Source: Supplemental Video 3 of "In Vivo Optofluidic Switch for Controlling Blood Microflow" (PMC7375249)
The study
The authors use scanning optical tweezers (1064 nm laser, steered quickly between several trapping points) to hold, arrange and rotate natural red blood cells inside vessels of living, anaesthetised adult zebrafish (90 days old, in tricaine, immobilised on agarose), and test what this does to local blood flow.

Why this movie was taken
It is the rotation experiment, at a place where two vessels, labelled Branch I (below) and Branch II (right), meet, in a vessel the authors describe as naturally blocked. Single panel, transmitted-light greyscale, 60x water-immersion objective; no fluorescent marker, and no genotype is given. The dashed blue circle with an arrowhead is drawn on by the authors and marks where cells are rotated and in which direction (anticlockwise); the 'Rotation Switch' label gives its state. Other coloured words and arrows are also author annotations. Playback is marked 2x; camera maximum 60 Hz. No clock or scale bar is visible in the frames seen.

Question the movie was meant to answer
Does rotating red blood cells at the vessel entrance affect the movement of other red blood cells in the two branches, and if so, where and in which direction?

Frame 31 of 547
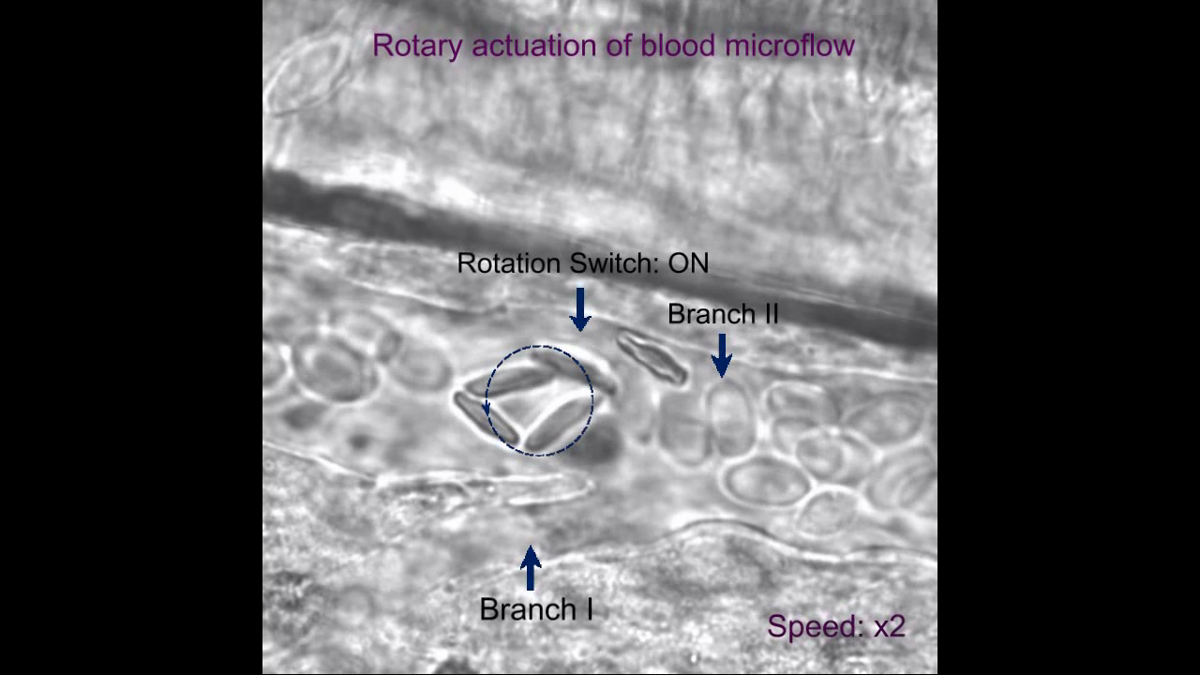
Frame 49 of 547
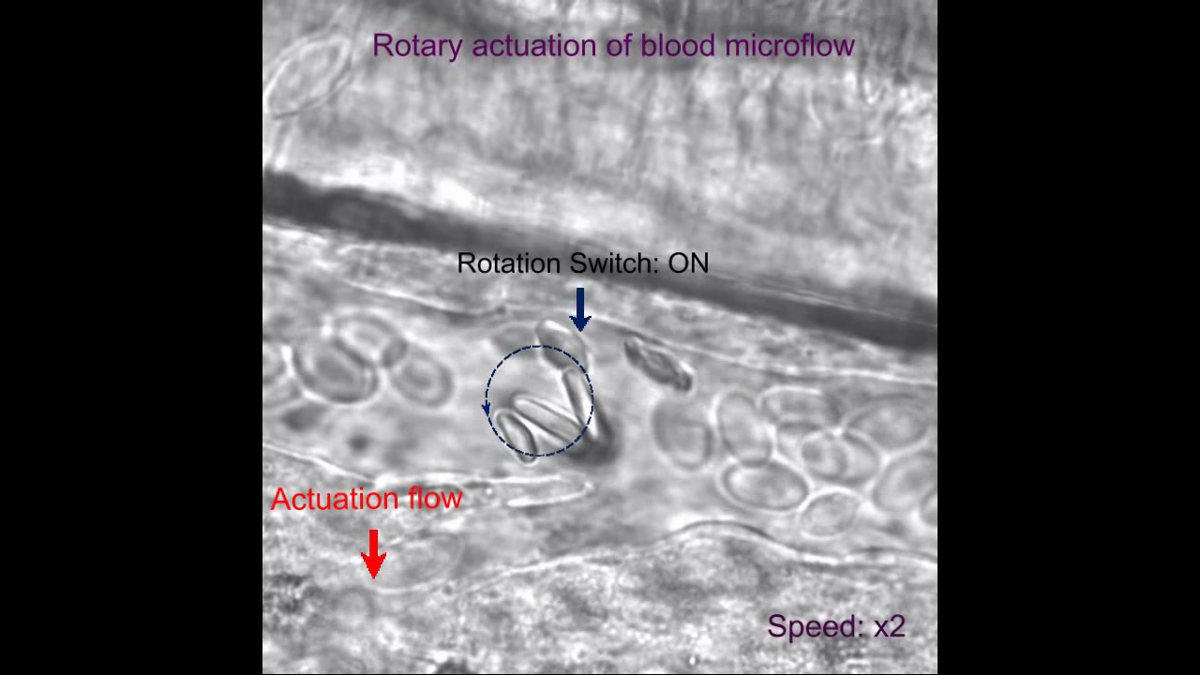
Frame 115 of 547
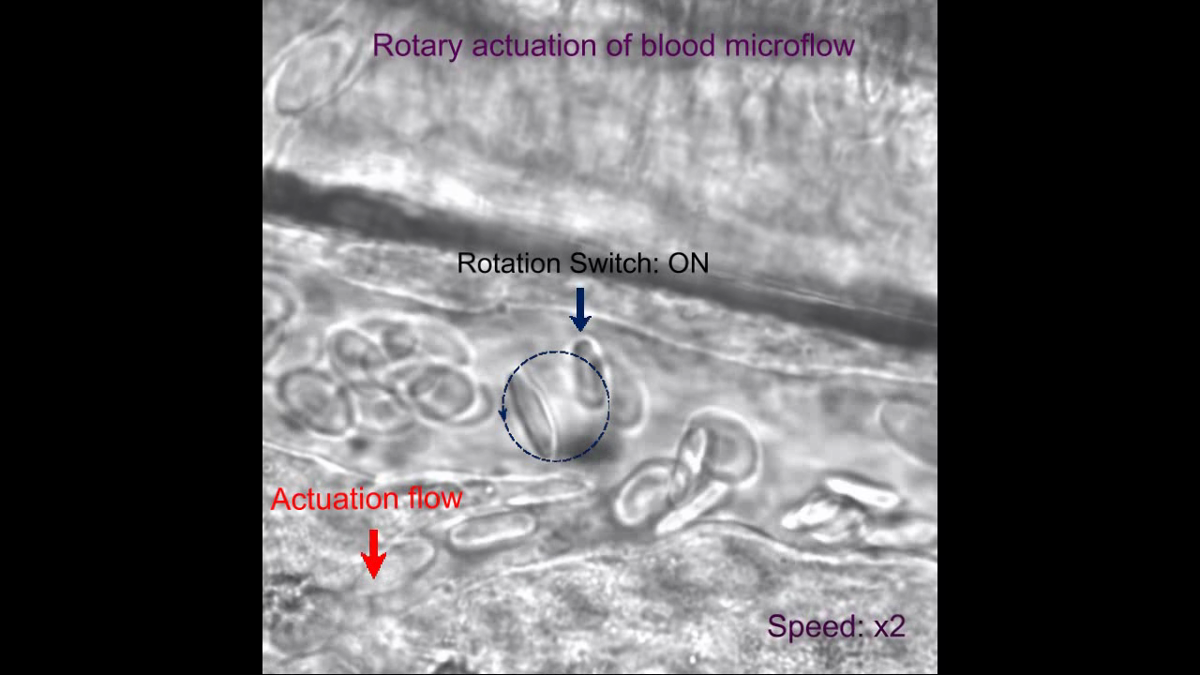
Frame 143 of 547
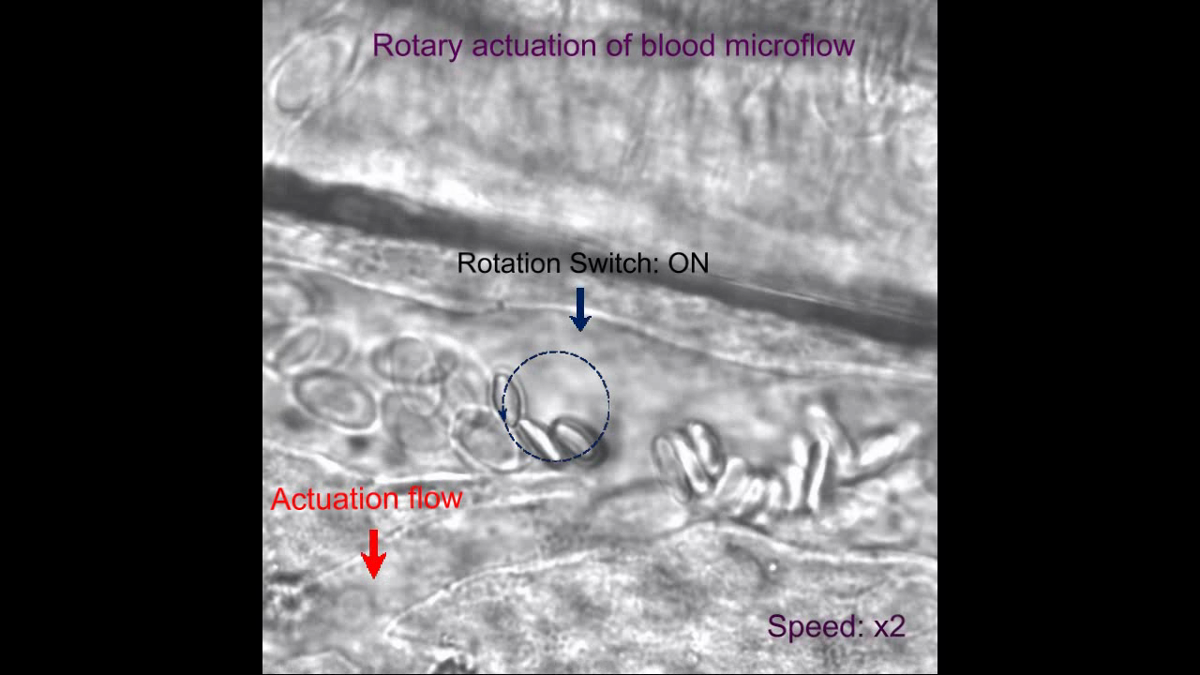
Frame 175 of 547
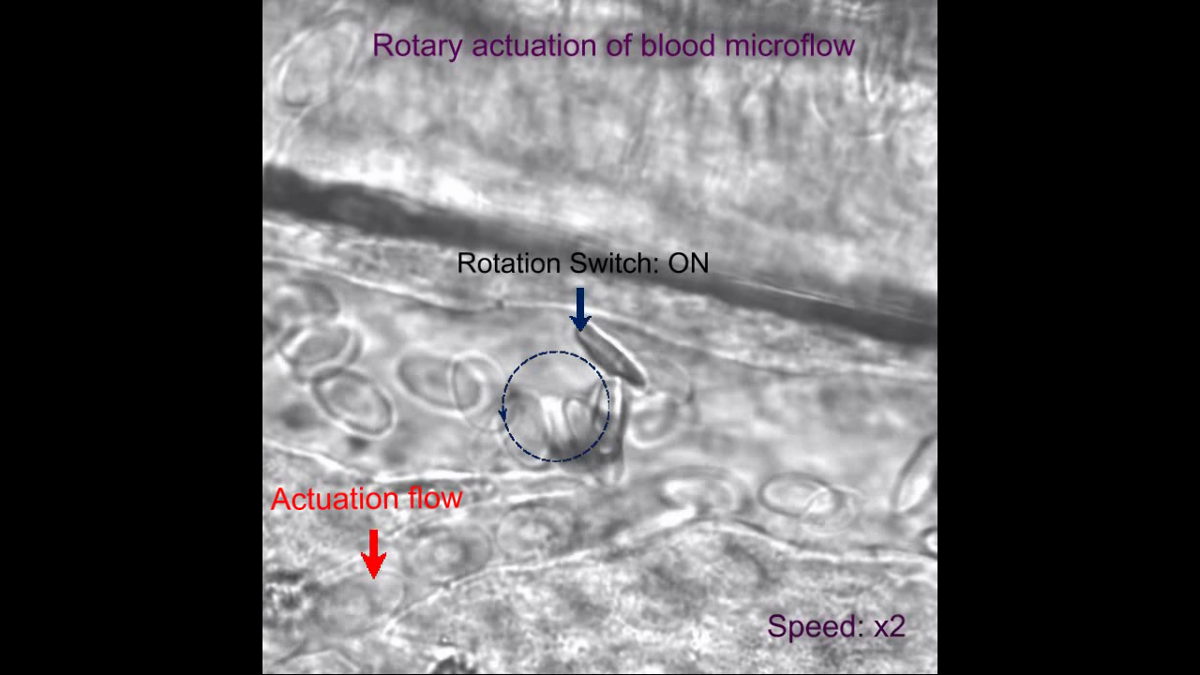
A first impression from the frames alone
Red cells enter from Branch I after each rotor loading and run along the rotor's lower edge into Branch II. Seen: no distinct cell lies in Branch I at the start. Cells arrive after the ring loads (about 40-49) and form a train (63-175). The longest gap in supply (about 310-460) spans most of OFF plus reloading, and cells return by 469. Established: at low Reynolds number a driven rotor drags plasma only while it is driven, and the lower edge of an anticlockwise rotor moves toward Branch II. Inference: off-centre rotor drag boosts weak residual flow, so a few trapped native cells act as a local pump. There is only one OFF period, and supply also pauses during ON.

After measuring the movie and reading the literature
Red-cell stream lags the rotor; cause untested
Red blood cells do stream out of a side vessel after laser-held cells are spun at its mouth in a zebrafish, as the authors report, but the stream starts and fades seconds out of step with the spinning, so this one movie cannot show that the spinning cells pump it.

Does a ring of laser-spun red cells pump blood out of a blocked side vessel? What cannot be tested comes first: this file has one OFF period, two loadings, no reversed or static-trap control, no heartbeat and no plasma tracer. Neither other movie shows a rotor. Cause therefore stays open.

The sequence described by the first reader is real. Branch I is empty for 44 of 44 opening frames, a train of cells follows the first loading, nothing enters from about 304 to 460, and cells return at 461-462. Cells are in Branch I in 200 of 467 ON frames and 11 of 80 OFF frames. The source paper reports all this, including delays of 3 s and 8 s, in Figure 4 and Figure S7.

Two parts of the reading fail. The first is immediacy. Direct viscous drag acts within milliseconds at this scale (established knowledge). Yet 6 of 6 Branch II cells failed to move downstream during 22 frames of full rotation, then 6 of 6 moved downstream from about 46. Branch I is also empty while the ring is loaded at 420-460 and almost empty at 184-210, and is busy with one or two cells turning at 229-274.

The second is that OFF means no supply. Rotation had nearly ceased by about 287, yet 1 cell is in Branch I at 299-300, leaves at 306-308 and crosses Branch II by about 342, at a Branch I speed inside the ON range. The 1 group that spans the switch moves 7.8 px/frame before and 7.0 just after. Flow then fades; by 341-460 the mean displacement is near zero, although 1 wall cell creeps on to about 388. The paper says no cells flowed out and flow stopped immediately, and its S7d panel matches frames labelled ON.

One test went against my first reading. Ring motion and supply match poorly at the same time (rho 0.45, p 0.185), but ring motion leads supply by 20-60 frames (rho up to 0.76; 0.82 in the later part alone; surrogate p 0.016). The lag was picked after looking and rests on two loadings, but a delayed rotor effect cannot be excluded.

I put patchy upstream flow at 0.45, a delayed rotor effect at 0.25, release of a jam at 0.15, and immediate drag alone at 0.07. The nearest paper opened besides the source, PMC10646234, reports local flow from spinning red cells in zebrafish, so local drag is not in doubt. What is left as new is a small correction: one cell, one OFF period, one vessel.

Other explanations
(a) Rotor drag as an immediate pump with cells tracking it frame by frame. For: lower rim moves toward Branch II; arrival after 2 of 2 loadings. Against: 6 of 6 still tracers in 24-46, OFF cell, no step at OFF. About 0.07 as sole cause.
(b) Delayed rotor effect: a real rotor contribution acting through upstream cell delivery, vessel compliance or change in the cell pack. For: lead of 1-3 bins, rho up to 0.76. Against: lag chosen after looking, two loadings, no tracer in upstream plasma. About 0.25.
(c) Picking cells out of a jam opens the path and residual pressure then drives flow. For: abrupt start at about 46-48. Against: resumption at 461 with few cells left to clear. About 0.15.
(d) Bernoulli pressure drop (authors): negligible at low Reynolds number (established knowledge). About 0.03.
(e) Laser heating or vascular response: no test. About 0.03.
(f) Label or edit error for the OFF cell: rotation visibly stopped before the label. About 0.02.

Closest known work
PMC7375249 (source, opened): same event and same delays, claimed as a pump. Left over: one OFF-period cell, no step at OFF and the S7d mismatch. PMC10646234 (opened at keyword passages only): same institution's later five-cell microrouter in zebrafish; rotating red cells drive a local flow, simulated peak 12.5 um/s. Same drag idea; differs in being near-field rather than vessel-scale supply. PMC4802177, PMC6750893, PMC7571285: search listings only, not opened.

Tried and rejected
My first report said supply does not follow rotor load; the lagged test went against that, so the verdict is now 'cannot tell'. Frame differences as flow: contaminated by focus jumps. First Branch I line lay on the wall, replaced. Tile means mix static background with cells. Gate counts merge touching cells, so no total cell count is claimed. Heartbeat from spectra: no stable peak, and part of that script ran out of memory. Ring angle plot is aliased when the ring is full, so no rotation rate is quoted; ring motion also rises with cell number and contrast.

